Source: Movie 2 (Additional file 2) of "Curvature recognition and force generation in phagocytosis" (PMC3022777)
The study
The authors feed living budding yeast to Dictyostelium discoideum cells and film how the cells handle particles of complex shape. The yeast is a Saccharomyces cerevisiae mutant arrested in budding, so many particles have two round lobes (mother and bud) joined by a concave neck.

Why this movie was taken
To follow filamentous actin together with the membrane of the phagocytic cup while a cell interacts with such a particle. The Dictyostelium cell (AX2-214 background) expresses PHcrac-GFP (green), which binds the phosphoinositides PI(3,4,5)P3 and PI(3,4)P2, and mRFP-LimEΔ (red), which labels filamentous actin. Confocal fluorescence is overlaid on greyscale brightfield, which shows the unlabelled yeast. Single panel; cells lie under a thin agarose layer. Frames are about 4 s apart; no clock is printed. Scale bar 10 µm.

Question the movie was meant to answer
How do the cup and the two labels behave over time as the cell interacts with a two-lobed yeast, and what happens to the particle?

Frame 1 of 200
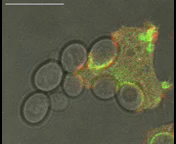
A Dictyostelium cell eats by wrapping yeast in a cup of its own plasma membrane. From other work, contact with a particle activates PI3-kinases, so PIP3 builds up on the cup membrane and recruits PHcrac-GFP from the cytosol, while Arp2/3-driven actin polymerisation, reported by LimEΔ, pushes the rim outward until it closes. A two-lobed yeast complicates this: the cup must follow a convex lobe, then negotiate a concave neck, and either continue over the second lobe, stall, or close at the neck. The experiment asks which happens, and what the two labels do meanwhile.

The cell has already engaged several yeast lobes at once. PHcrac lines the membrane against two of them, one on each side of the cell, in open arcs with LimEΔ alongside, so these are partial cups. A lobe between them touches the cell with little of either label, suggesting that contact alone does not sustain signalling. A tongue of cytoplasm pushes between the lobes, with LimEΔ enriched at its tip. PHcrac also marks patches on the side away from the yeast, with actin at the adjacent edge, probably ruffles or pseudopods that compete for the same machinery. A neighbouring cell holds a PHcrac-lined arc, probably another cup. Which lobes are joined as mother and bud is not yet certain.

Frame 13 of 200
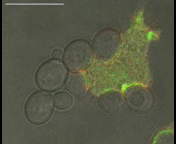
The cell's cups are switching on and off rather than advancing steadily. Around the top lobe, PHcrac lines the contact and LimEΔ traces thinly around much of the far side, as if the rim were trying to encircle it. Both labels then fade by the current frame while the cell stays in contact, so PIP3 and actin decline together without engulfment, probably as PI3-kinase activity falls and phosphatases such as PTEN prevail.

On the opposite side, the outer arm of the lower cup has withdrawn, yet PHcrac concentrates in the crevice between that lobe and its neighbour, with LimEΔ toward the outer rim. These two lobes may be a mother and bud, making the crevice the neck. The neighbour, nearly unlabelled at first, lights up with PHcrac within about 12 s, goes dark again for some 10–15 s, and carries a fresh arc in the current frame, so its signalling is intermittent under continuous contact.

The tongue has broadened, leaving a thin LimEΔ-positive strand between lobes. On the free side, one PHcrac-rich protrusion is lost while others form.

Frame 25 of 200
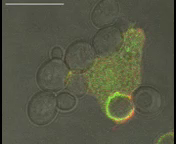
The cell commits to one lobe of the lower pair and abandons the other. Over about 48 s, PHcrac brightens along the lobe nearer the cell's middle, and the cup's outer arm creeps down its flank, then sweeps around the far side in the last 16 s or so. Meanwhile the adjoining lobe's cup loses PHcrac first, while LimEΔ lingers briefly, and the membrane then withdraws from it. The two cups probably compete for signalling and actin components.

PHcrac lines the body of the winning cup while LimEΔ concentrates at its advancing rim, fitting actin polymerisation driving the edge with PIP3-rich membrane behind it. The inner rim has held at the crevice, and the outer rim now reaches it from the other side, so the cup nearly encircles the lobe up to the contact. The pair stays together, supporting a mother–bud neck, but this plane does not show whether the cup has sealed. On the free side, the PHcrac-rich tip has faded and retracted.

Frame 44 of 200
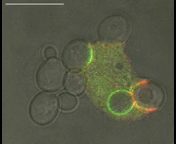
The cup passes the crevice and restarts on the second lobe, so the abandonment I described in the last note was only temporary. Within about 12 s, LimEΔ gathers at the outer crevice while the inner arm, lined by PHcrac, climbs onto the second lobe. The outer arm follows, and both soon flank the lobe, with LimEΔ strongest at their tips and PHcrac mainly behind. Advance then slows near the lobe's widest part, where the rim must probably stretch furthest.

Around the first lobe, LimEΔ fades while PHcrac persists as a smooth ring, so actin disassembles before the phosphoinositide signal ends. Both labels also mark the interface between lobes. Membrane may have squeezed in beside an intact neck outside this plane, or the first lobe may already be sealed off with a second cup starting there.

Elsewhere, PHcrac flares and fades on the top lobe, then appears on its neighbour, while the thin strand between lobes retracts.

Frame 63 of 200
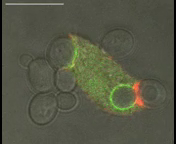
The second cup fails and collapses back onto the crevice. Its arms hold near the lobe's widest part for about 24 s while PHcrac fades from them, then withdraw over roughly the next 30 s. LimEΔ does not fade with PHcrac as it did in the earlier failed cup; it condenses into two thick wedges at the crevice, joined by a band, and persists through the current frame. Actin there is therefore no longer tied to strong local PIP3.

The wedges are probably a cross-section through an actin collar around the neck, perhaps squeezing it in an attempt to close or sever. The connecting band suggests this plane cuts through membrane beside the neck rather than the neck itself. The first lobe keeps its PHcrac lining, weakest toward the collar, so it remains held, but sealing is still unproven.

At the opposite end, the cell stretches along the upper lobe, with PHcrac on the contact and LimEΔ at the leading tip, while its former broad edge beneath the top lobe narrows away.

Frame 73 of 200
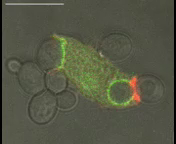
The cell now works as two separate ends: a growing cup at the upper lobe and an actin collar stalled at the neck. Over about 40 s the upper cup's PHcrac lining extends across its contact face. Its LimEΔ-positive tips reach over the lobe's flank and into the crevice with its neighbour. PHcrac has stayed on this lobe since before the second cup collapsed, so this site keeps signalling while the earlier cup on the top lobe has died away. The upper lobe and attached yeast shift away by about 2 µm while the cell front follows; the front probably pushes the yeast as well as wrapping it.

At the other end, LimEΔ persists as two wedges and a band, without visible tightening. The two lobes keep their spacing and shift slightly together toward the cell's advancing end, as expected if an intact neck lets the cell tow both. The collar therefore grips without severing so far. Steady intensity alone cannot tell a static network from a renewing one, but in a companion recording of this study bleached GFP-actin at such a neck regains most of its signal within about 15 s, so continued turnover probably sustains the collar. The first lobe remains PHcrac-lined, so its signal outlasts the second cup's collapse.

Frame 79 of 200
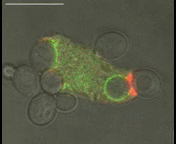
The cell keeps pulling itself toward the yeast cluster, and its upper cup makes modest progress. The outer arm, with LimEΔ at its tip and PHcrac behind, slides a little further over the upper lobe's flank, while the inner arm stays at the crevice. The lobe is displaced by about another micrometre, so part of the front's advance still goes into pushing rather than wrapping. In the last two frames, PHcrac lights up where the cell edge meets the crevice between the adjacent small lobe and the next yeast; without clear LimEΔ enrichment, this may be a nascent cup or ruffle.

At the other end, both lobes follow by nearly 1 µm without separating, strengthening the case for an intact neck. The LimEΔ collar moves with them, neither tightening nor dispersing visibly, and PHcrac still lines the first lobe. The yeast on the cell's flank also shifts, though its contact has little of either label, so adhesion alone can probably carry a particle without triggering a cup.

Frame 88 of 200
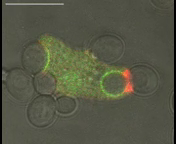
The upper cup loses ground at its outer rim even as the cell front keeps advancing. The outer arm's LimEΔ-positive tip, which had curved over the upper lobe, fades and blunts within about 25 s, and the cytoplasm behind it now projects past the lobe's flank instead of following its curve. PHcrac still lines the contact face, so PIP3 signalling persists there without a strongly actin-rich rim. The lobe moves roughly another 1.5 µm ahead of the cell, so pushing again outpaces wrapping.

The PHcrac patch beside the small lobe opens into a short loop, flattens along the adjacent yeast and disappears within about 30 s. It was therefore a transient ruffle or an abortive cup, probably because it never gained sustained actin assembly.

At the neck, the LimEΔ wedges keep their separation while both lobes travel nearly 1 µm with the cell. The collar thus still grips without visible constriction, and the first lobe retains its PHcrac lining.

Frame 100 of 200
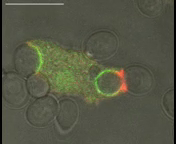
The upper cup recovers its actin rim. Within about 16 s the blunt outer arm regains a narrow LimEΔ-positive tip that again follows the lobe's curve, and PHcrac then brightens along the contact face. This fits persistent PIP3 signalling allowing actin assembly at the edge to restart. The tip gains well under 1 µm relative to the lobe, while the lobe is pushed more than 1 µm, so wrapping remains slow.

At the neck, the LimEΔ collar keeps nearly the same width and both lobes are again towed by almost 1 µm, so a stalled grip still fits best. PHcrac continues to line the first lobe.

Both labels flare briefly at the flank yeast, then fade without a cup forming, so that contact is not wholly silent as I suggested earlier. A small protrusion carrying both labels emerges late near the first lobe. A label-free compartment becomes distinct beside that lobe, probably a filling contractile vacuole, though a vacuole moving into focus is possible.

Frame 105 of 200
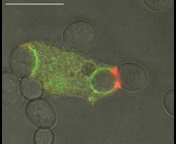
The upper cup now gains on its lobe while continuing to push it. Over about 20 s the outer arm extends as a thin, LimEΔ-tipped lip roughly 0.4 µm further around the lobe, with PHcrac still lining the contact face, so the restarted actin rim is yielding slow progress. The lobe is displaced by about 1 µm, and both towed lobes follow by a similar distance. The LimEΔ collar, about 4.1 µm across when it formed, now spans roughly 3.6 µm, so it is probably tightening slowly while it grips. Its signal also dips, so a slight tilt of the collar could account for part of this, and the lobes keep their spacing.

The flank yeast abruptly slips and rolls more than 3 µm along the cell within one frame interval, without a visible flare of either label. The roll carries its small bud away from the contact. Its attachment was therefore weak, and probably gave way under tension as the cell moved.

The small protrusion beside the first lobe narrows to a knob that briefly brightens with PHcrac, contacting no yeast in this plane, so it is probably a spontaneous ruffle. The label-free compartment widens without visibly emptying, compatible with a filling contractile vacuole.

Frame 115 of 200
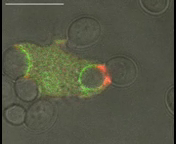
The cell's rear now catches up with its front, so the body shortens by about 1 µm. The first and second lobes are towed roughly 2 µm, while the upper lobe is pushed only about 1.2 µm. The towed pair tilts slightly but keeps its spacing, again fitting an intact neck. The LimEΔ collar narrows no further, although its upper wedge spreads back along the first lobe. The upper cup keeps its LimEΔ tips and PHcrac lining, but its outer lip gains no ground on the lobe.

The label-free compartment disappears within about 8 s after filling slowly, which favours contractile vacuole discharge over a yeast-containing compartment; drift out of focus remains possible. The knob beside the first lobe brightens with PHcrac at its base, then flattens into the cell edge.

Late in the interval, a protrusion carrying both labels reaches the flank yeast, either a fresh probe or membrane drawn out by lingering adhesion. Beyond the small lobe, a mother and bud swing round together within one frame interval, so their hold on the cell is weak.

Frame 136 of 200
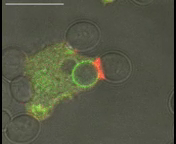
The cell gives up the upper lobe and repolarises toward another yeast. The upper cup's PHcrac lining thins over roughly 40–55 s and its LimEΔ tips disappear, then the edge draws back. As it fades, both labels appear beside the small lobe; within about 30 s this patch becomes a small cup-like ruffle, then a broad protrusion reaching the neighbouring mother–bud pair. Loss of one front as another forms suggests competition for PI3-kinase signalling and actin machinery.

The towed lobes shift about 1 µm early, then nearly stop, as expected if traction from the upper end is lost. Their spacing is unchanged. The LimEΔ collar fills into a more continuous band without narrowing, so it still has not severed the pair. PHcrac lines the first lobe more evenly and now extends closer to the collar.

The label-free compartment refills in the same place, strengthening the contractile-vacuole interpretation. At the flank yeast, a small PHcrac patch with a LimEΔ tip appears last, probably a new probe.

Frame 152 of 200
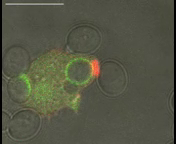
The cell now appears to break the link between the two lobes, so the stall at the neck gives way. LimEΔ, still concave-sided for most of the interval, compacts into a short straight band over the last 20–25 s, shrinking from nearly 4 to about 3 µm, fastest in the final 8 s. In those same 8 s PHcrac rises on the neck side of the first lobe's ring, where it had been weakest, so membrane carrying PIP3/PI(3,4)P2 now extends behind the actin band; the phagosome is probably closing there. The second lobe swings and turns by about 1.3 µm around the band and their spacing widens by 0.3–0.4 µm, ending the rigid towing. Actin constriction probably severed the neck, although rotation out of plane or separation of two merely adhering yeasts remains possible. In a companion recording a myosin-II-null cell makes a similar compact band before two lobes part, so myosin II is not essential for this step.

Both labels fade at the lower mother–bud pair within about 12 s, so that new front was transient. PHcrac later spreads over the small lobe's contact face with little LimEΔ, suggesting signalling precedes strong actin assembly there. Meanwhile a new PHcrac-rich protrusion emerges from the edge below the first lobe. The label-free compartment vanishes after about 90 s and another grows on the first lobe's opposite side, compatible with contractile vacuoles, which last about 100 s in cells kept in water [PMC7262877].

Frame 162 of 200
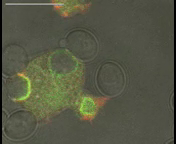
The cell completes uptake of the first lobe and leaves the second outside. The LimEΔ band keeps shrinking to about 2 µm, dims by about 12 s and is gone by about 20 s. As it goes, PHcrac on the former neck side matches the rest of the ring, so the lining becomes continuous before the lobe moves. The ring then thins as the lobe travels more than 3 µm inward, with cytoplasm between it and the old neck. The second lobe hardly moves, so the mechanical link is lost. This strongly supports phagosome sealing and separation at the neck. The second lobe keeps its smooth outline, so a septum may already have divided the two; merely adhering yeasts remain possible. Actin again disassembles before the PIP3/PI(3,4)P2 signal fades.

At the small lobe, PHcrac brightens and LimEΔ gathers at both arms, turning a signalling patch into an advancing cup. The new protrusion on the edge below the first lobe grows into a PHcrac-based, LimEΔ-tipped crown with no yeast inside. Its ring-like final section is probably a macropinocytic ruffle, whose actin-rich edge reaches the second lobe.

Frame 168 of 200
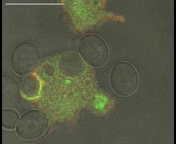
The cell is now processing the swallowed lobe: its phagosome loses nearly all remaining PHcrac while moving freely in the cytoplasm, as a sealed compartment should. Measured against the yeast left outside, since the field itself slides by over 2 µm, it travels about 2.5 µm deeper within 12 s and then most of the way back. Phosphatases have probably removed most PIP3 and PI(3,4)P2. As the ring fades, a compact PHcrac spot without LimEΔ appears in the cytoplasm just beside the phagosome, on its inward-facing side rather than at the old neck, and stays put for about 20 s while the phagosome slides past. A faint strand between them suggests membrane retrieved from the phagosome, though an unrelated vesicle entering focus is possible.

At the small lobe, the arm away from the upper lobe gains roughly 1.5 µm, whereas the other holds at the crevice despite LimEΔ there. Contact with the neighbouring yeast probably obstructs it.

The empty crown withdraws from the second lobe and contracts into a PHcrac patch as LimEΔ weakens; no vesicle visibly departs, so collapse or closure remains open. A label-free compartment refills beside the phagosome. Another Dictyostelium cell comes in beyond the flank yeast and touches it with a LimEΔ-rich filopodium, then its body, without a PHcrac cup so far.

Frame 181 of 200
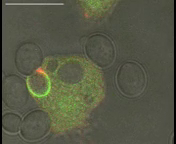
The cell carries its cup around almost the whole small lobe, stopping at the junction with the upper lobe. Over about 50 s the outer arm, briefly LimEΔ-tipped, slides between lobe and neighbouring yeast to reach that junction. LimEΔ then leaves the cup body, which keeps bright PHcrac, and condenses into a wedge on the inner side of the crevice. This resembles the earlier collar, so small and upper lobes are probably bud and mother, and the arm I called obstructed was probably held at a neck. Sealing is not shown.

The crown's PHcrac patch moves several micrometres into the cytoplasm within 16 s, then disperses as its protrusion flattens. That favours macropinocytic closure over collapse, though no clear vesicle is resolved.

The swallowed lobe's phagosome, now without obvious PHcrac, shifts about 3 µm within 8 s, probably by microtubule motors or cytoplasmic flow. The neighbouring cell withdraws from its budded yeast without forming a cup.

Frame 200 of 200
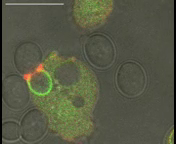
The cell builds a second actin collar at a neck. LimEΔ, at first a wedge on the inner side of the small–upper lobe junction, spreads across the interface within about 24 s, and a matching wedge appears on the outer side by about 40 s. A brief LimEΔ-rich extension onto the upper lobe's flank with some PHcrac at its tip then shrinks back, so the cell tries the next lobe but does not commit. PHcrac stays bright around the small lobe and weakest at the collar, repeating the earlier pattern. This supports a bud–mother pair and a response triggered by neck shape. The collar does not clearly narrow and the lobes remain together, so the movie ends with sealing and separation unresolved.

The first lobe's phagosome stays inside without regaining PHcrac. The label-free compartment near the cup disappears by about 64 s while another grows deeper in the cell, still compatible with contractile-vacuole cycling. PHcrac flares twice on the other Dictyostelium cell, each time fading without any visible yeast contact, probably as spontaneous ruffles.

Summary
The Dictyostelium cell couples PIP3/PI(3,4)P2 signalling on the cup membrane to actin assembly at its rim, and adjusts this coupling to yeast shape. At first, several cups flared and failed. By about 1.6 min (frame 25) one nearly encircled a lobe, and by 2.9 min it had restarted over the adjoining lobe. That second cup stalled near the lobe's widest part and withdrew to the neck by 4.1 min, where LimEΔ condensed into a collar. For roughly six minutes the collar gripped, narrowing only slowly from about 4.1 to 3.5 µm, while the cell towed both lobes and pushed another yeast at its front. At about 10 min (frame 152) the actin band compacted within tens of seconds, PHcrac filled in on the neck side of the first lobe, and the second lobe swung away. By 10.7 min the first lobe had moved inward, leaving the second outside, and its phagosome lost nearly all PHcrac within the next half minute. By 13.3 min the cell had wrapped another lobe and built a second collar.

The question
The movie answers this partly, but well for one particle. PHcrac lines the cup body while LimEΔ leads at the rim (frames 25–44). At the neck, LimEΔ becomes a persistent collar while PHcrac stays on the enclosed lobe (frames 63–136). The second lobe is tried and rejected, then the first is taken in alone (frames 152–168), so the apparent pair is divided rather than swallowed whole. This is not the only outcome: in a companion movie with the same labels, a second-lobe cup collapses to a similar collar, then extends again and swallows both lobes. Inward movement within a complete PHcrac ring strongly supports sealing but does not prove it. A single plane cannot show whether the neck was cut, a septum already existed, or two yeasts merely adhered. The second collar (frames 181–200) repeats the pattern, but its outcome is unseen.

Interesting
First, the collar outlives strong local PIP3 and forms at two concave junctions (frames 63, 200), so actin there may respond to curvature or to a stalled rim. I am fairly sure of the uncoupling, less of its cause. Companion movies show that neck actin turns over within seconds, that myosin II is not enriched there, and that a myosin-II-null cell can still separate two lobes, so Arp2/3-driven assembly is a better candidate for the squeezing force than myosin II. PI3-kinase inhibition after collar formation, Arp2/3 inhibition and dumbbell-shaped beads could test it.

Second, PHcrac persists on the first lobe for minutes while the collar stands, then declines once the neck side is lined and the actin band goes, starting before the inward movement (frames 152–168). Sealing may permit phosphoinositide removal, or the collar may restrict membrane exchange. My confidence is moderate: there is one event here, but in the companion movie a fully engulfed pair also loses PHcrac while a lobe still held open at its neck keeps it. An impermeant dye to time sealing, tracked with PTEN and the 5-phosphatase Dd5P4, would help.

Third, the upper cup faded as another front formed, and the collar compacted only after the upper cup and that front had both gone (frames 115–152). Fronts may compete for actin, or reduced traction may permit closure. My confidence is low, because a new cup was already starting on the small lobe as the collar compacted. Offering a competing yeast, or removing one with a micropipette, while timing closure would test this.

